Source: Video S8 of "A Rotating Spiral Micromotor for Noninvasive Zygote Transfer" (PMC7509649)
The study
The authors make micrometre-scale magnetic propellers of two shapes, helix and spiral, by 3D laser lithography, and test them as carriers for single oocytes and zygotes, with assisted reproduction in mind. An external, homogeneous rotating magnetic field (1-20 mT) drives them; an operator steers by hand by tilting the field's rotation axis with a 3D mouse.

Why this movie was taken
It belongs to the cargo tests of the helix design. Three examples, labelled in the frames, follow one another; each has one helix and a bovine zygote (about 120-150 µm across, round). The helices are iron-coated, with a head ring about 100 µm wide meant to push a cell from behind. Medium is printed on the frames: example 1 is in OVF (viscous oviduct fluid from cows), example 3 in TCMair (water-based culture medium). Transmitted light, inverted microscope, 10x objective, no fluorescence; recorded at 10 frames per second, labelled 4x speed. No clock or scale bar is seen in the frames checked. Dark borders are probably channel walls (not labelled).

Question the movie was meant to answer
How do a helix and a zygote behave together while the helix is driven and steered through the fluid?

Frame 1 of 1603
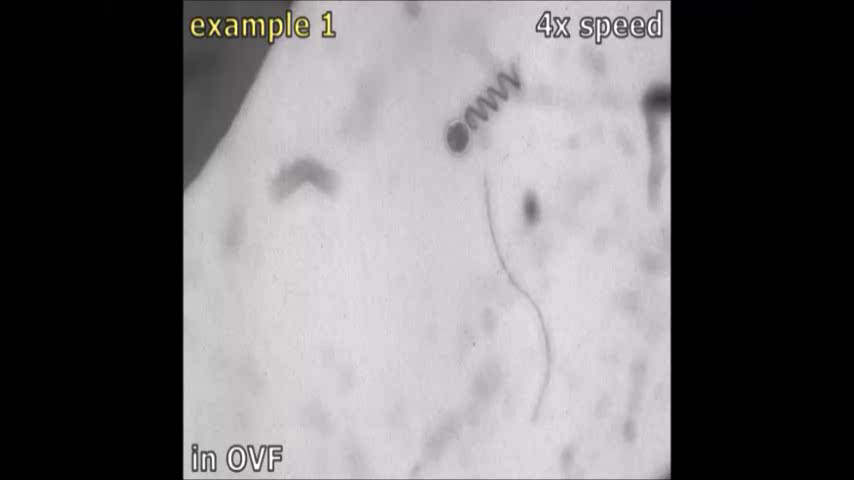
The system is a living but passive cell paired with an artificial motor. A bovine zygote cannot swim; in the cow, beating cilia and muscular contractions of the oviduct carry it toward the uterus. Here an iron-coated helix is meant to replace that transport: the rotating field turns it, and at this scale, where viscosity dominates and inertia is negligible, its corkscrew turns rotation into forward thrust. Its head ring should push the zygote from behind, but nothing in the design described clamps the cell, so carriage depends on contact, drag and steering. The test is whether the pair stays together, first in viscous oviduct fluid, which resembles the zygote's natural surroundings.

At the start, the zygote already sits at one end of the helix, close to its long axis, as expected for pushing. Its cytoplasm is dark, probably because bovine eggs are rich in light-scattering lipid droplets, and the thin pale rim is probably the zona pellucida, the glycoprotein coat that would take the mechanical load. No bulky cumulus layer surrounds it. The head ring cannot be distinguished clearly from the cell, so true contact is uncertain, and a single frame cannot show rotation or travel. The long thin strand nearby is probably a loose fibre or mucus thread.

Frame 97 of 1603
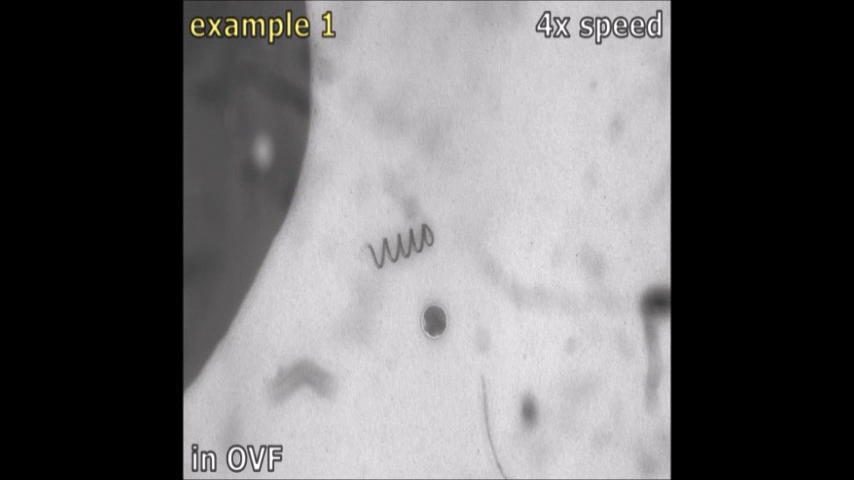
The helix first carries the zygote along a curved path, then loses it or lets it go. Past the stationary background debris, the cell keeps its place at the helix's leading end as the helix changes heading, so its motion comes from the motor, through direct contact or the viscous fluid between them. As the turn tightens, the zygote slips off the long axis and ends up beside the head, where thrust no longer passes through its centre. It then moves partway back with the reoriented helix, and finally lies free, several cell radii away. The late shift of wall and debris together is stage movement, not flow.

This fits a coupling with no clamp or strong adhesion, but whether the release was intended is unclear. The zygote still looks round inside an intact rim. Its dark cytoplasm now shows an indented outline, probably a different side turned into view, since passive cells roll easily under off-centre contact and shear.

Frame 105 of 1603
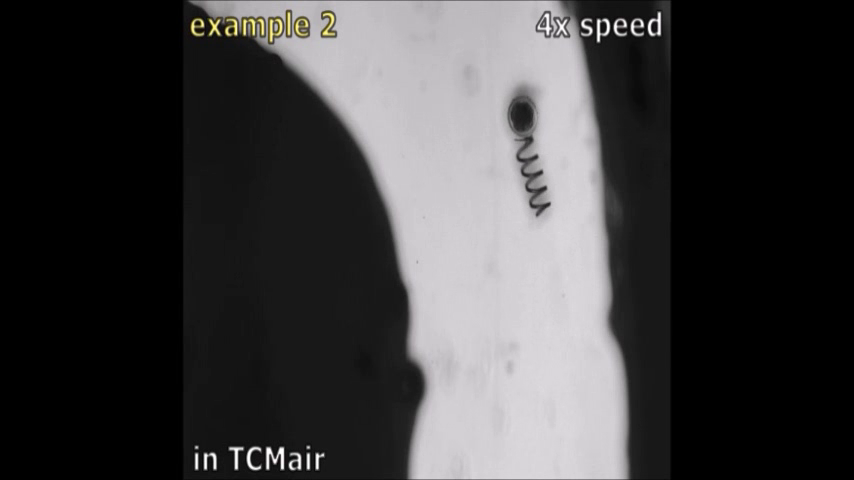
The movie now starts a separate experiment, so nothing here continues the release seen in oviduct fluid. The new pair is in TCMair, a thin, water-based culture medium, inside a narrower channel. At this size viscous drag probably still outweighs inertia, so the helix should still work as a corkscrew. Thinner fluid lowers thrust and drag together and lets the helix follow a faster field, but it also lets a dense cell sink sooner and damps sideways drift less.

The zygote again sits at one end of the helix, nearly on its axis and apparently touching it, the position from which pushing or towing is possible. A single frame shows neither travel nor which end leads. Its round outer coat, probably the zona pellucida, encloses dark cytoplasm, with a narrow gap between them that is probably the perivitelline space. The coat shows no obvious dent where the helix meets it, so any contact force appears small.

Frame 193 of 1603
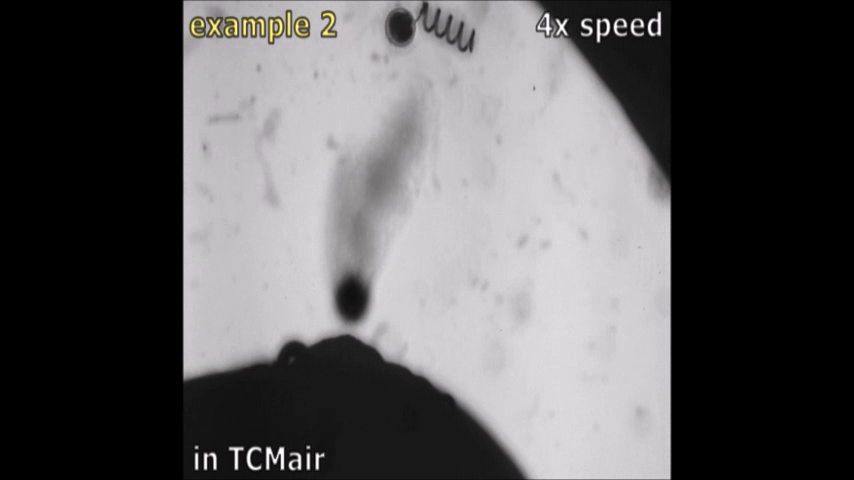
The helix moves the zygote about 15 cell diameters along the curved channel, but as repeated loss and recapture rather than one steady push. The pair first turns and travels with the cell at the helix's leading end. The zygote then comes free beside the helix, is moved on again off-axis, separates more widely as the helix turns, and finally lies close to its tip again. A fixed dark deposit and the wall show that this is real travel, not just stage movement.

Between separations the cell even moves back about three diameters, either from a nudge or from flow around the rotating helix; I cannot tell which. Part of the helix's displacement is across its own axis, probably rolling on the floor, as rotating bodies near a surface do, though unseen turns could contribute.

Ready loss supports contact pushing without strong adhesion, while recapture shows that steering can compensate. The zygote's outer coat remains round, with no visible damage; viability cannot be judged.

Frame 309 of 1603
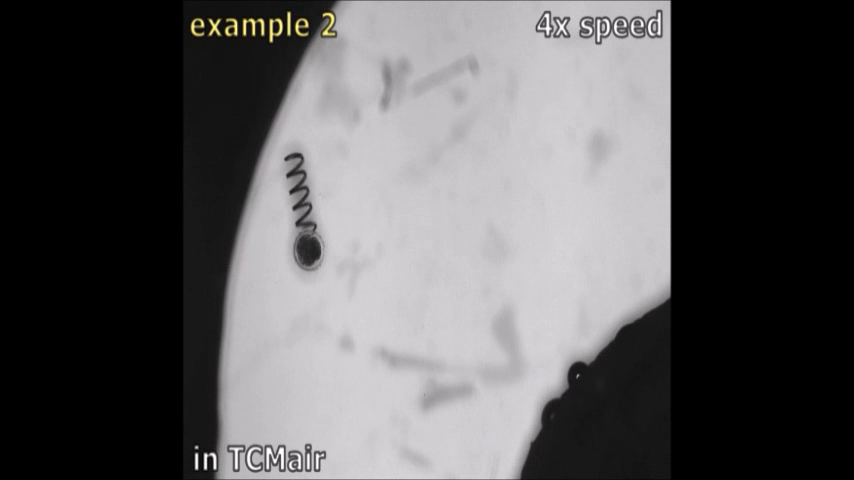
The helix now keeps the zygote in front of it for the whole interval, carrying it roughly 25 cell diameters around the channel bend while turning by a little over 100°. Travel is fairly steady. The cell sits slightly off-axis at times but returns to the head without separating, so TCMair itself does not cause loss. Probably the gentler turn lets contact and drag from the fluid re-centre the cell, whereas earlier, sharper turns outran it.

The helix points persistently inward of its path, and the pair drifts about 25-35° toward the outer wall. This supports the rolling suggested earlier: near a surface, rotation adds sideways motion, which the operator is probably offsetting by steering inward. The pair crosses a blurred deposit without displacing it, so the two probably lie at different depths.

The zygote's coat stays intact; its slight elongation keeps one orientation as the helix turns, so it is probably image stretch rather than compression.

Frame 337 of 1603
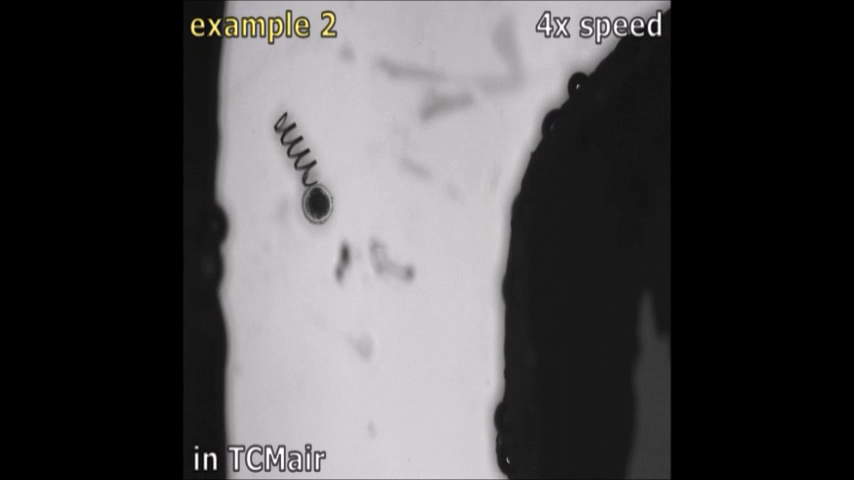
The helix still holds the zygote at its leading end and carries it about seven more cell diameters out of the bend into the straighter stretch, with no separation. Measured against fixed deposits, progress is always forward, at a pace close to that of the previous interval.

The helix's heading is not steady. Its axis points inward of the channel direction throughout, but the angle jumps back and forth between roughly 10° and 35° from one view to the next, faster than the views can follow. This could be frequent realignment by the operator or a wobble of the loaded helix; I cannot tell which, so I would not tie single swings to single shifts of the cell. Meanwhile the zygote lies sometimes on-axis and sometimes beside the head on the inner side, without being lost. The coupling therefore tolerates small, rapid misalignments without a clamp.

The average inward angle, with travel along the channel, again fits sideways drift, probably from rolling near the floor. In other work, helices turning close to a wall drift perpendicular to their long axis (PMC7614617).

The zygote's coat remains intact. Its dark cytoplasm changes outline, probably because the cell rolls as it is pushed.

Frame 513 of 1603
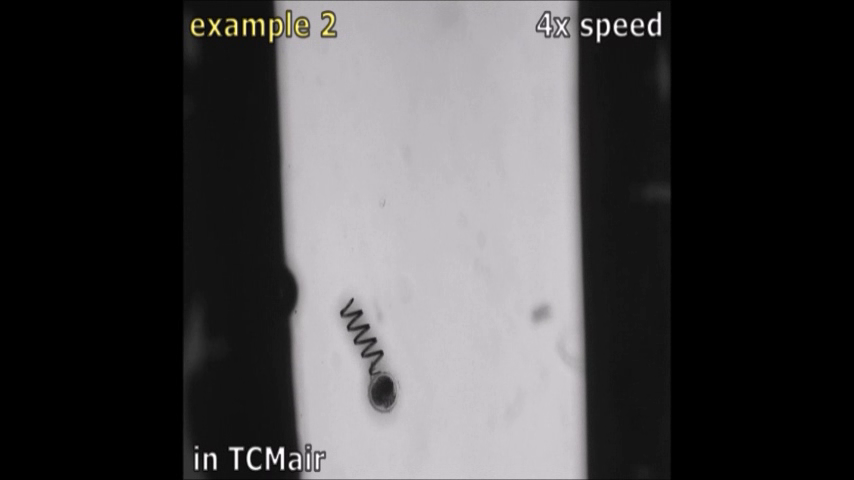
The helix keeps the zygote at its leading end throughout the long straight stretch, giving the steadiest carriage so far. The pair advances about 45 cell diameters, close to eight per 30 frames, with no sign of stalling or loss.

Coupling remains loose. The helix's angle to the channel scatters mostly between about 10° and 50°, and usually reverses its change from one view to the next. These are quick corrections by the operator or a wobble of the loaded helix, not slow turns. The cell shifts around its tip by up to about half its own width, yet is not lost, so contact and drag probably re-centre it; the authors also describe a vortex inside the helix that helps to hold the cargo at times, which these frames do not show directly.

The helix always points away from the near wall, on average by about 30°, yet the pair travels along the channel. This crabwise travel strengthens the case for sideways rolling near the floor, with the operator aiming off to compensate. The pair crosses a blurred strand without deforming it, so they probably lie at different depths.

The zona remains intact, while the cytoplasm's constantly changing pattern still fits a rolling cell.

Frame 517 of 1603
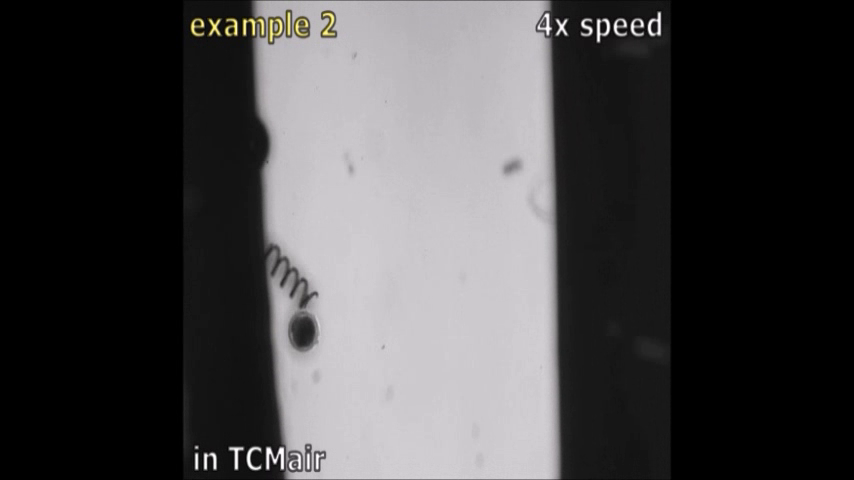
The helix keeps the zygote at its leading end, but the pair has now drifted toward the near wall. Relative to the wall's bump and a fixed deposit, the cell has advanced two to three diameters along the channel and shifted nearly two across it. Its centre is now only just over one diameter from the wall, and the helix's tail reaches the wall's edge. Such a displacement is several times larger than the usual progress over so few frames, so time was probably cut and speed cannot be judged.

The helix's axis now points roughly 40° away from the wall. That lies within the rapid scatter of headings seen along the straight stretch, so it need not be a counter-steer. The zygote lags on the wall side of that axis, close to the head, which fits the persistent sideways drift of the pair. The coils appear as open loops, suggesting some tilt out of the image plane, from wobble, steering or contact with the wall; I cannot tell which. The zona still looks intact.

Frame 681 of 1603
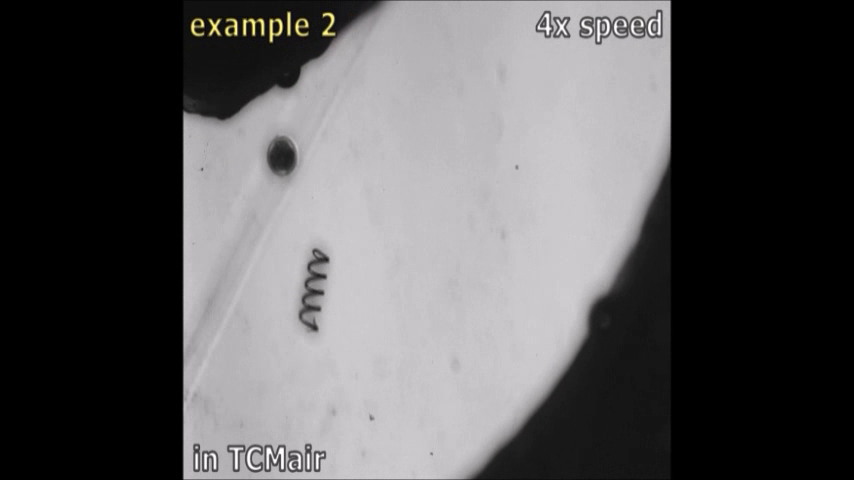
The helix frees the zygote from the near wall and carries it into the next bend, where it repeatedly loses and recaptures it. Beside the wall the cell first slips next to the head, then returns near the tip. At the bend it comes free on the inner-wall side, ending about three diameters across the channel from its earlier line. The helix turns toward it, catches it at its tip and presses it against the inner wall. It then swings into the space behind the cell and drives it back about two diameters toward mid-channel, where it is lost again. While the cell drifts less than one more diameter, the helix circles along the wall, lies nearly crosswise with its tail there, and recaptures the cell almost on-axis.

The pair then travels about nine diameters before the last separation, which leaves the zygote near the inner wall and the helix two to three diameters beyond it.

Loss again accompanies the sharper heading changes, as expected for pushing without a clamp. The coils open most in brief moments when the helix is clear of the wall, so tilt from steering or wobble seems likelier than wall contact. The zona stays intact; whether the last separation was deliberate is unclear.

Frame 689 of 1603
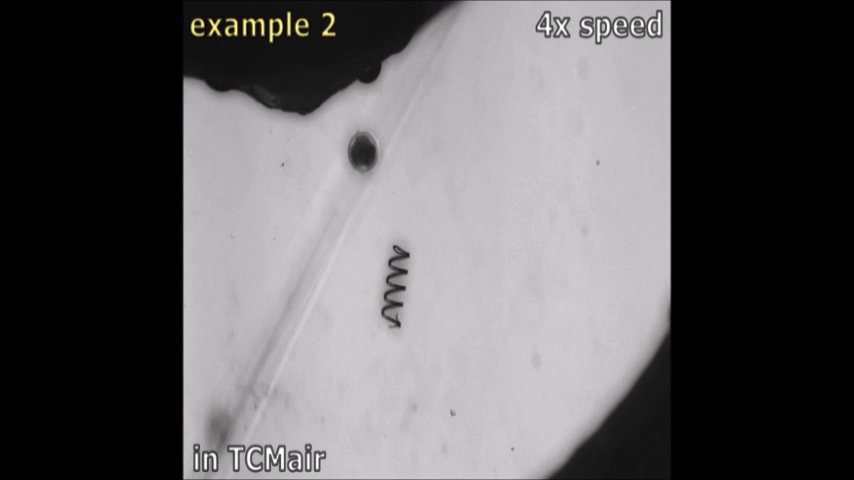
The helix and zygote are now both at rest, about three to four cell diameters apart. Both shift together with the fixed deposits and the channel wall, so this is stage movement, not transport. At the pace of the earlier straight run, the helix would have covered about two diameters in this time, so its forward drive has effectively stopped. The loops of its coils change slightly in appearance while its position and heading hold. That could be a slow turn or tilt in place, but I cannot tell whether the field is still rotating.

The still zygote serves as a useful control: with no helix pushing, it does not drift, so there is no appreciable bulk flow here, and it has probably settled on the floor. This strengthens the case that its earlier travel came from the motor. The pause after separation makes a deliberate release somewhat more plausible, though not certain. The zona still looks intact.

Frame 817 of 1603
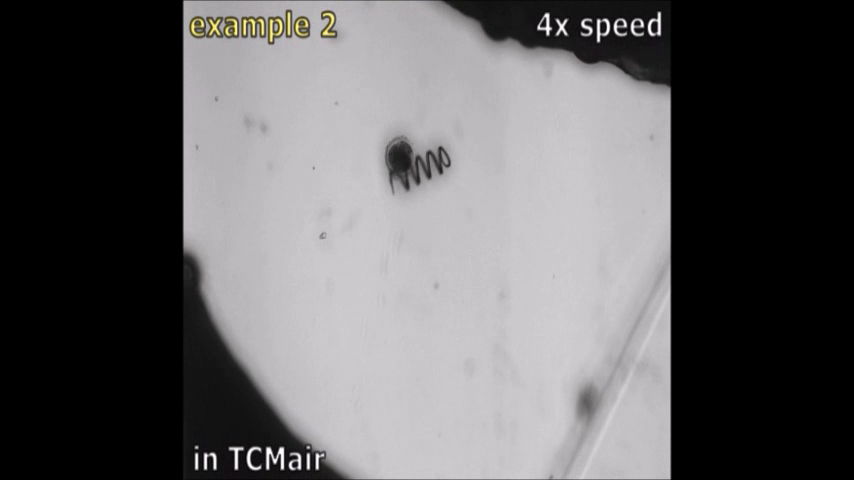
The operator brings the resting helix around the zygote and recaptures it, making this a clearly steered pickup rather than chance contact. After a short rest, the helix leaves and the cell stays put, confirming that nothing tethers them. The helix loops out six to seven diameters toward the outer wall and back along a wide arc, turning through well over a right angle on the way. It moves now along its axis, now across it, so this excursion alone does not separate rolling from steering.

While the helix is still several diameters away, the cell creeps about 0.8 diameter, slowly and steadily, so this is not a nudge; flow from the rotating helix is the likeliest cause, because the cell had been still during the rest.

The helix then approaches from the side opposite its resting place and takes the cell at its leading tip. It carries it about nine to ten diameters at a fairly steady pace, with the path again about 40° off the helix's axis and to the same side of its heading as in earlier carriage. That constant side fits rolling near the floor.

Near the end the helix briefly appears short with open loops, so it is tilted out of the image plane, and the cell slips beside the head and overlaps the front coils; they probably lie at different depths. The zona looks intact.

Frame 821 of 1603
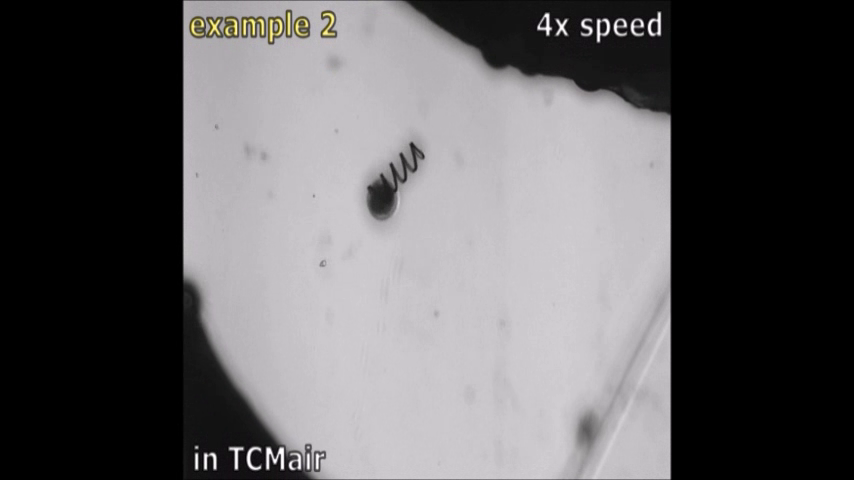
The helix regains the zygote at its leading tip by shifting past it, so the slip beside the head was a brief misalignment rather than another loss. Measured against fixed deposits, the helix turns about 20° and shifts roughly one cell diameter, almost entirely across its axis. The zygote moves only about two-thirds of a diameter, along the new heading, and passes from one side of the head to near the axis, still overlapping the front coils. Sideways motion, probably rolling near the floor, may have done much of this re-centring. The turn is no larger than the helix's usual quick changes of heading, so it need not be a deliberate correction.

The pale gap between cytoplasm and zona, previously most obvious on the side away from the helix, now shows best on nearly the opposite face. This fits the cell rolling as the helix passed, though shadow from the overlapping coils could contribute. The visible zona remains smooth and undented.

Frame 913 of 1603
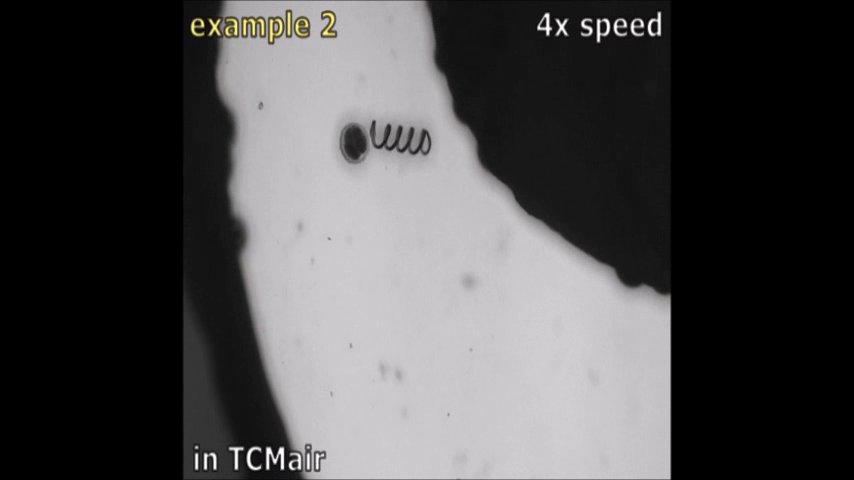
The helix works the zygote around the bend by repeated loss and recapture, not steady pushing. It overshoots, leaving the cell free after nearly three diameters, and nudges it on toward the inner wall. It then gets between cell and wall and drives the cell back to mid-channel, where it slips alongside. Recaptured at the tip, the cell returns toward the wall, is lost again about two diameters from the helix, and ends nearly on-axis at its tip. Its path is roughly 25 diameters for a net gain of about nine, so loose coupling costs efficiency.

The helix's heading changes here by tens of degrees between closely spaced views, far more than on the straight stretch, as expected for repeated realignment by the operator. Part of its motion is across its axis, but with so much turning this interval neither supports nor weakens rolling near the floor.

A thin line briefly bridges cell and head, probably part of the ring or last coil; their later separation argues against a lasting tether. The zona remains intact.

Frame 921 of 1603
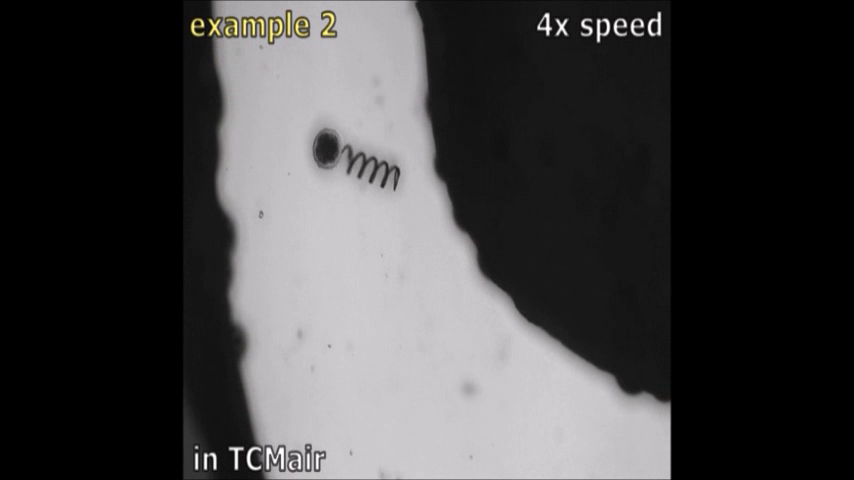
The helix carries the zygote about three cell diameters out of the bend while keeping it near its leading end. Relative to fixed deposits, the cell first moves about one diameter along the channel while the helix, still lying crosswise, advances much less, leaving the cell off-axis beside the head. The rotating head or its flow probably swept it sideways. The helix's axis then swings by about 30° and the helix shifts along the channel, so that the cell is again near the tip. Finally, the heading partly swings back and both move slightly toward the outer wall.

Most of the helix's middle displacement is oblique or across its axis, again consistent with rolling near the floor. Here that sideways motion helps transport, because it points along the channel. During the swing the coils briefly open into loops and the helix looks about a sixth shorter, well clear of the wall. It is therefore tilted out of the image plane, from steering or from wobble; the swing in and back within so few frames fits either. The zona remains round and intact, and the cytoplasm's changed outline still fits a rolling cell.

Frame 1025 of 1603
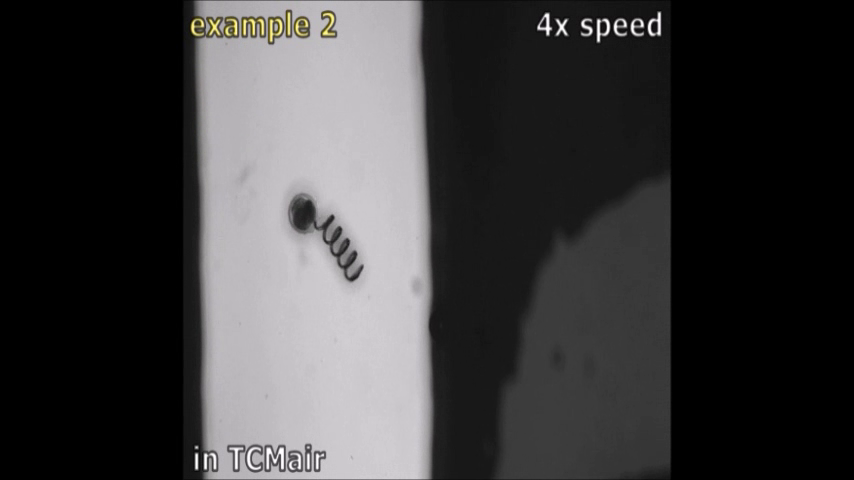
The helix now makes its second sustained run, carrying the zygote out of the bend and more than 20 cell diameters along the straight channel without a clear loss. Measured against fixed marks, the cell advances about 3.5-4 diameters per 17 frames, slightly slower than on the earlier straight run.

The axis swings repeatedly between nearly parallel to the channel and about 60° toward the outer wall, often within a few frames, and on average points about 35-40° off the path. Because these swings are quick and irregular, single headings cannot be matched to single drifts of the pair. The average does hold: the pair travels along the channel, to the same side of the helix's heading as on the first straight run although it now goes the opposite way. That rules out a steady flow or tilt of the chamber as the cause and fits sideways rolling, which the operator offsets by aiming toward the outer wall. The zygote sits beside the head at several near-parallel headings, then is regained near the tip.

At moments the helix looks shorter, with open loops, more than image stretch can explain, so some tilt out of the image plane is again likely, perhaps contributing to the slips. The zona remains round, while the shifted cytoplasm pattern still fits rolling.

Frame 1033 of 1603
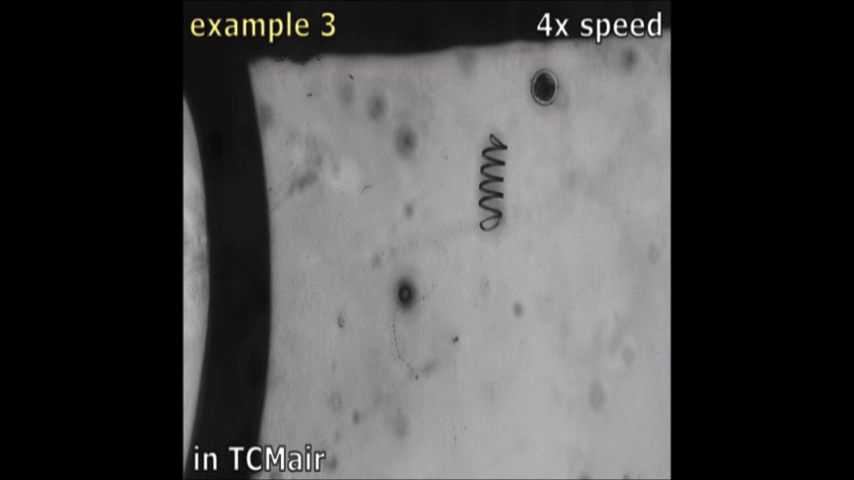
The movie switches to a third, separate experiment, again in TCMair but in a broad chamber. Just before the cut, the second pair is still together: the helix swings closer to the channel direction and carries its zygote nearly one more diameter past a fixed deposit, so that run ends in carriage, not loss.

In the new example the zygote starts alone, near the chamber wall, and the helix has to find it. The helix turns about 15° toward the cell and its leading tip advances roughly one cell diameter, cutting the distance from the tip to the cell's centre from about three diameters to about two. Its coils change appearance, consistent with rotation driving this approach. The zygote and the fixed deposits barely move, so appreciable bulk flow is unlikely and any flow from the rotor is still too weak to shift the cell visibly; it has probably settled on the floor.

The zona encloses dark cytoplasm with a narrow gap, and looks intact before contact.

